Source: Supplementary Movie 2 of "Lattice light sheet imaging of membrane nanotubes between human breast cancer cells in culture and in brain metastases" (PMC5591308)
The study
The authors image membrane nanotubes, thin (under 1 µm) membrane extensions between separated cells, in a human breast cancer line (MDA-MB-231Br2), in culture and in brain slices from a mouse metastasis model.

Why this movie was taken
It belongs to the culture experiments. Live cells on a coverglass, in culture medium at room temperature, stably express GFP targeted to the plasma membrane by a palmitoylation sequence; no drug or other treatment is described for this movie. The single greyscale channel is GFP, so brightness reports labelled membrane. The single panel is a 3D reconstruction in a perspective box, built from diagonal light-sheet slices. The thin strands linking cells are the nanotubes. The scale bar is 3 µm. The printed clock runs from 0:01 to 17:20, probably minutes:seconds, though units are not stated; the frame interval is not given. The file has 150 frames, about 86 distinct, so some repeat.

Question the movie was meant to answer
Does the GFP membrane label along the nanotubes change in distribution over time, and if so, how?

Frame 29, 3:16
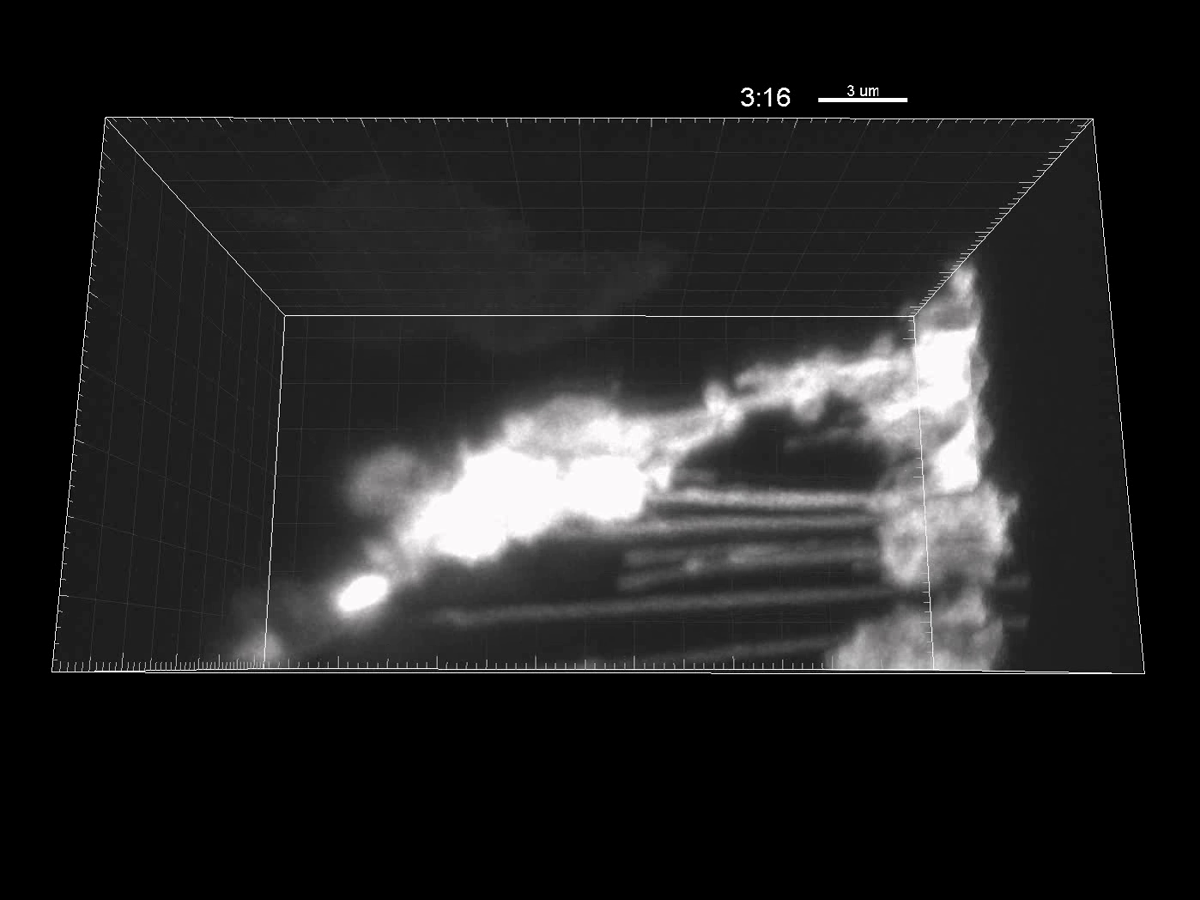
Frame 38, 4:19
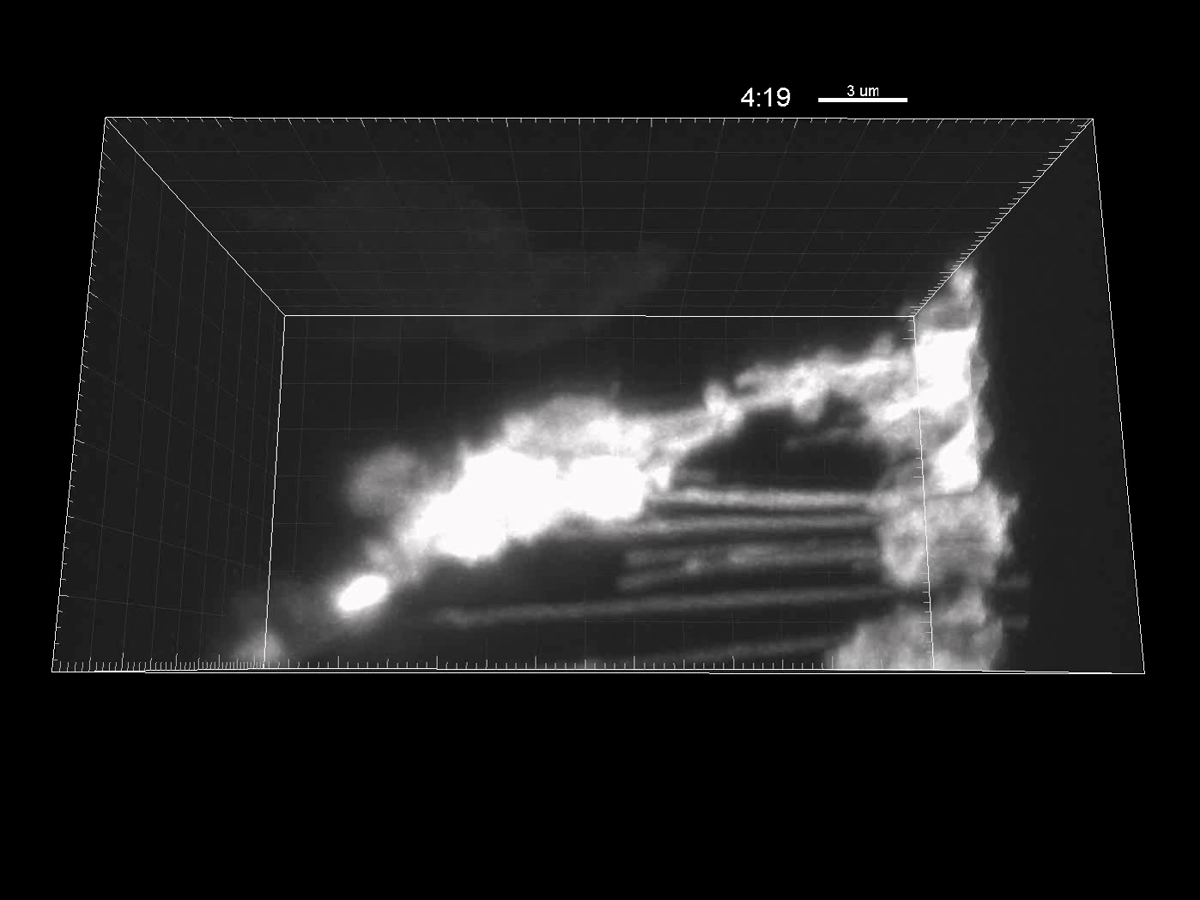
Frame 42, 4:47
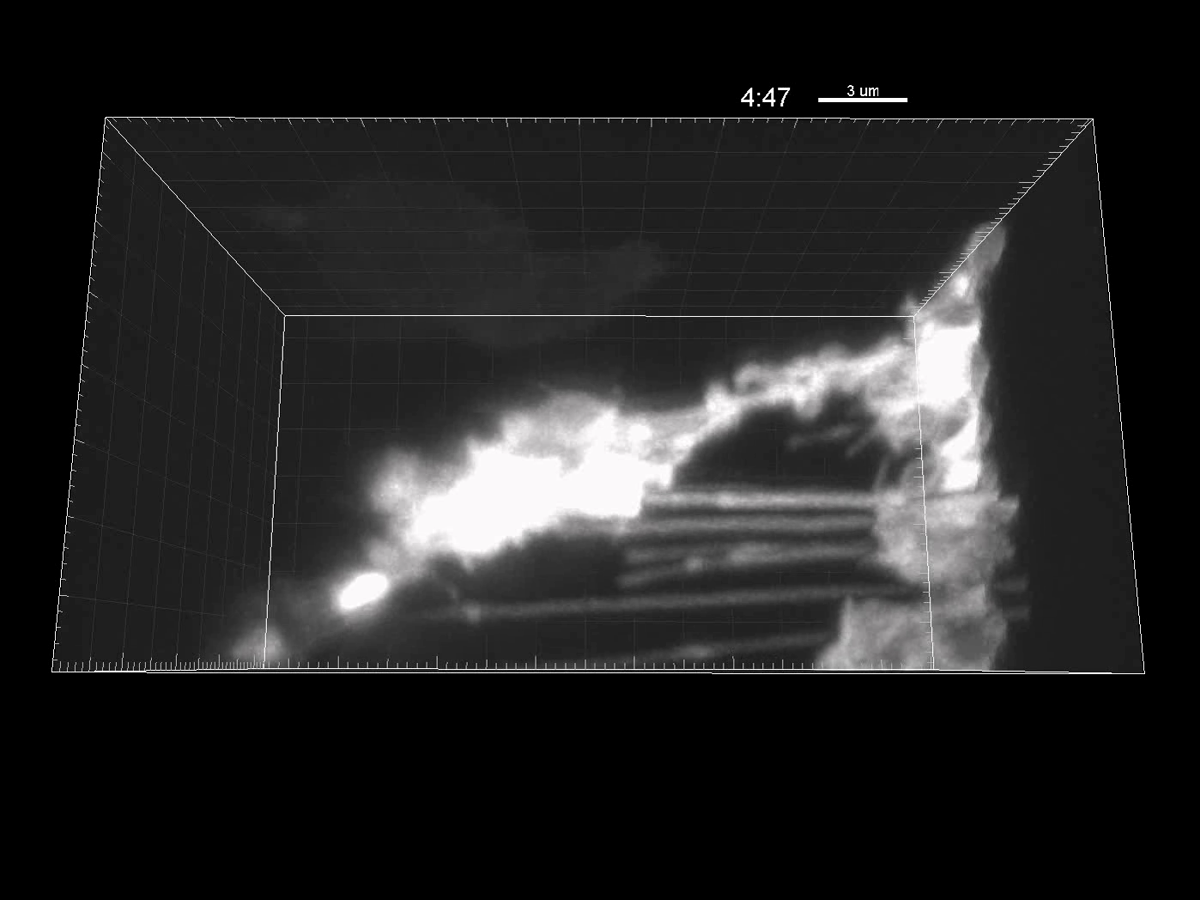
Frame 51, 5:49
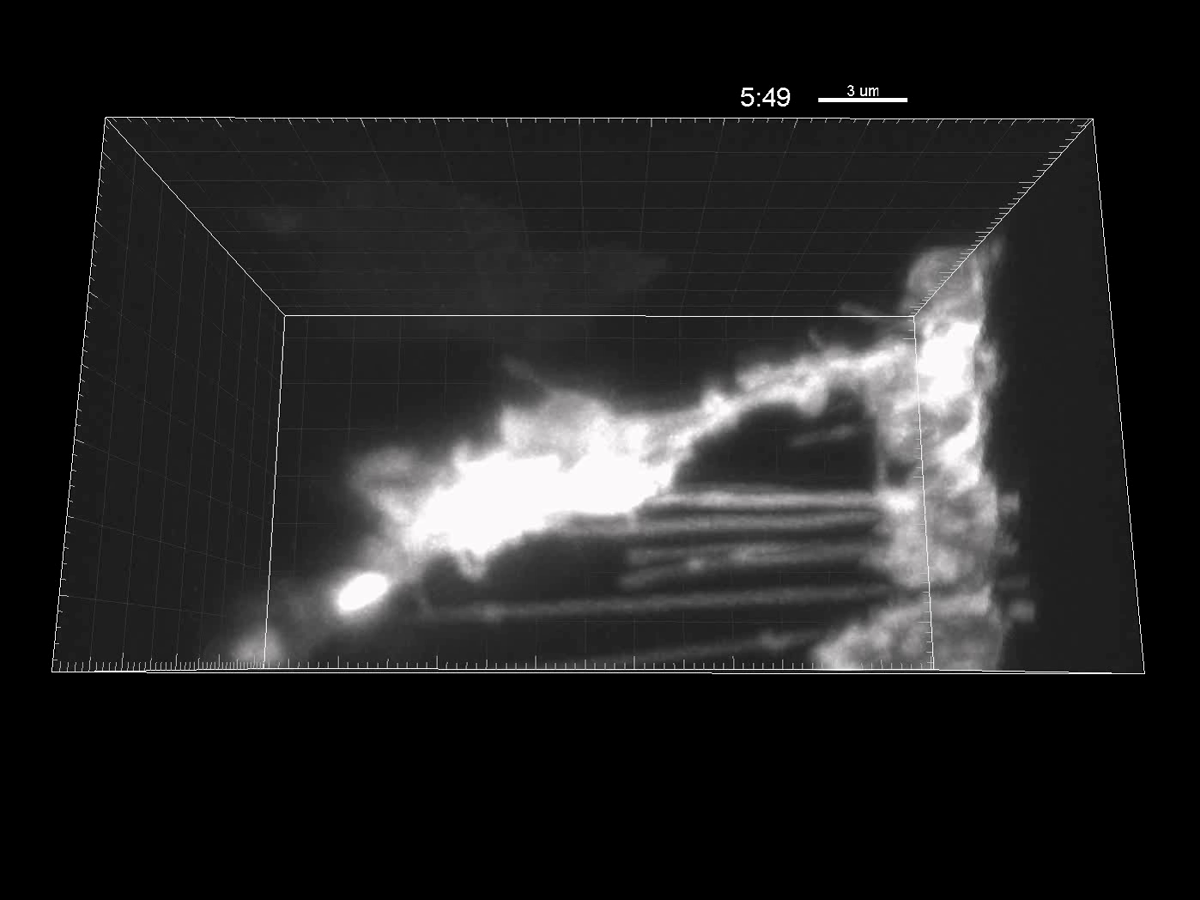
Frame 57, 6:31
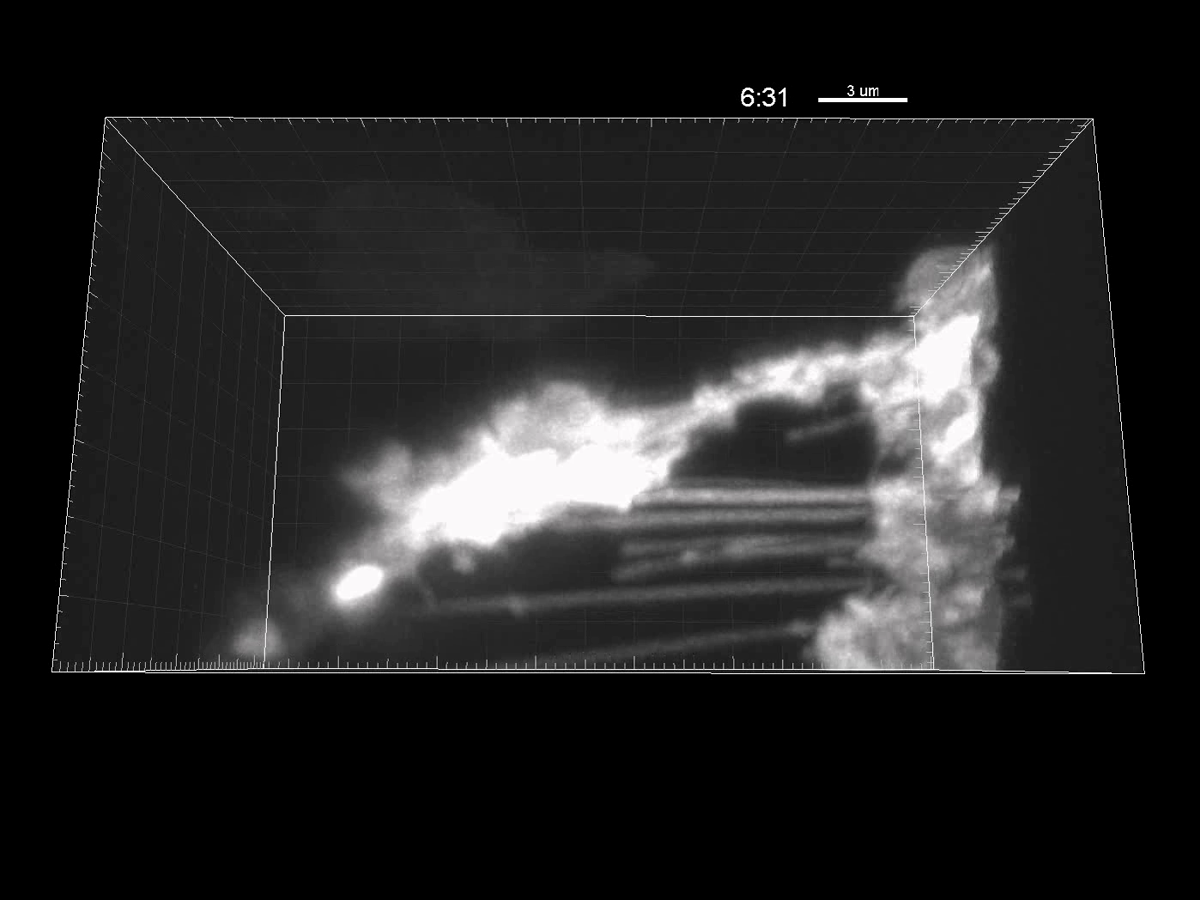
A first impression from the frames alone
The travelling packet first appears where a filopodium-like spike touches the tube. At 4:26 the bead is seen at the tip of a spike from the brighter cell. By 5:49 it lies clear of the spike and goes on toward the ruffled cell. Inference: a filopodium may hand membrane to the side of an existing tube, or may pull out a bulge that is then carried off. That would be a lateral loading route and not entry at the tube's end. A spike also met this tube at 1:24, and one lay near it at 14:19 to 15:49, with no clear travelling bead afterwards, so contact is not sufficient and the association may be chance.

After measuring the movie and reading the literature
Spike and moving nanotube bead: probably coincidence
One bright membrane bead travels along a thin tube between cancer cells, and a small spike lies beside it at 4:26, but a swelling that fits the bead's path is already there one scan earlier with no spike visible, so loading by that spike is not supported.

What the claim needs could not be tested: there is one bead birth in view, one colour, a fixed projection and one volume every 65 s. Whether spikes cause beads is therefore open in principle. What can be checked speaks against the spike at 4:26.

A membrane bead travels along the lower nanotube from near the brighter cell to the ruffled cell, in 11 of 11 volumes from 4:26 on, and at 4:26 a thin spike lies beside it. Both are real.

The bead does not clearly first appear there. After subtraction of the tube's usual profile, 4:26 gives an excess of +416 at x=472, but 3:16 already gives +208 at x=456, against noise near 37. The later track extrapolates to x=447-452 at 3:16. No spike reaches the tube then: contrast beside the tube is 3.8, against 22.8 at 4:26. I infer that this swelling is the bead. It is dimmer and slanted, and nothing is detected at the predicted position at 2:13, so I cannot follow the bead back to the tube's end.

There is no clear bridge at 4:26. Brightness falls from 86 to 61 between spike and bead before rising to 120, and the paper's Figure 2e shows the spike ending just short of the bead. The gap is near the resolution limit, so touching is not excluded.

Spikes are common here. One touches or nearly touches the tube in about 8 of 17 volumes by eye, and spike signal lies close by in 10 of 17. No second bead forms on this tube. A bead on the lowest tube, followed in three volumes, has its origin out of view and does not help.

The strongest rival is the contact at 1:24, where the spike merges into a swelling of +361. That spot is gone at 2:13, and the track extrapolates to well upstream, so loading there would need a backward step. An unseen contact between volumes remains possible.

The source paper already plots this traffic on 22 nanotubes as nearly uniform, one-way transport, with this bead as its example; it does not discuss entry. The nearest idea in print that I opened is the side contact between Hedgehog cytonemes, proposed as a transfer site.

Verdict: one already-published bead passing a busy spike, about 65%; lateral loading by the spike at 4:26, about 7%. The other two movies have no time course of beads.

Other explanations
1. The spike at 4:26 loaded the bead laterally: about 7%. For: adjacent in projection; the bead brightens from +208 to +416 as the spike arrives. Against: earlier swelling, dim neck, no bead at later approaches.
2. The contact at 1:24 loaded it: about 12%. For: the spike rises continuously into a bright swelling at x=470-478, excess +361, so the first reader's 'no clear travelling bead afterwards' is too strong. Against: the spot is gone at 2:13 (-131 at x=470), and the track extrapolates to x=405-427 at 1:24, roughly 1.5-2 um upstream, so material would have to go backwards first.
3. An unseen contact between volumes loaded it: about 6%. Cannot be tested at 65 s.
4. The 3:16 swelling is a piece of spike lying along the tube and the bead formed later: about 6%. For: slanted shape. Against: smooth positions 456, 472, 491.
5. The spike is a root or branch of the tube: about 4%. Against: tube is visible to the left of the junction and in volumes without a spike.
Artefacts: the saturated cell does not reach the bead; the slow view drift is smaller than the bead's motion.
Side observation: a second bead on the lowest tube moves right, x=700, 776, 799 in three volumes (peaks 57.5, 48.3, 57.1 against 25-27; the last is at the edge of the search window). No spike is seen at it, but its origin is out of view, so it says little about loading.

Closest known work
PMC5591308 (source, opened): nearest. Same bead and tube, spike visible in Figure 2e; nothing on loading.
PMC5565369 (opened, passages): nearest for the idea. Hedgehog-sending and -receiving cytonemes in flies make contacts along their lengths, proposed as sites of transfer. Differs: no bead shown being loaded into a tube and carried off in the passages read.
PMC10585809 (opened, passages): macrophage filopodia make and release tip vesicles. Differs: delivered to cells, not to the side of a nanotube.
PMC11257967 (opened, passages): review of vesicles from protrusions, with pulling on contact suggested to cause tip scission; no side loading of nanotubes in the passages read.
PMC13410376 (opened, passages): amoeba nanotubes carry cargo; no side loading in the passages read.
PMC7018976 (abstract only): model of beads on nanotubes.
Left as new: only the untested idea of side loading; nothing established here.

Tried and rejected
An automatic per-column ridge fit failed in later volumes and was replaced by a two-parameter line search. Peak calling against a single-volume baseline missed the visible bead in several volumes; subtracting the per-position median recovered it in every volume from 4:26 on. The first search for the second bead was contaminated by axis ticks; a refit found it in three volumes, and an apparent fourth position at x=585 is withdrawn because it falls on a tick. The automatic reference bead jumped between objects, so no drift-corrected speeds are claimed. The spike score misreads the bead as spike in the near band at 4:26, so contact counts rest on the eye with the 12-20 px band as support. Nine literature searches found no report of side loading of a nanotube bead by a filopodium.

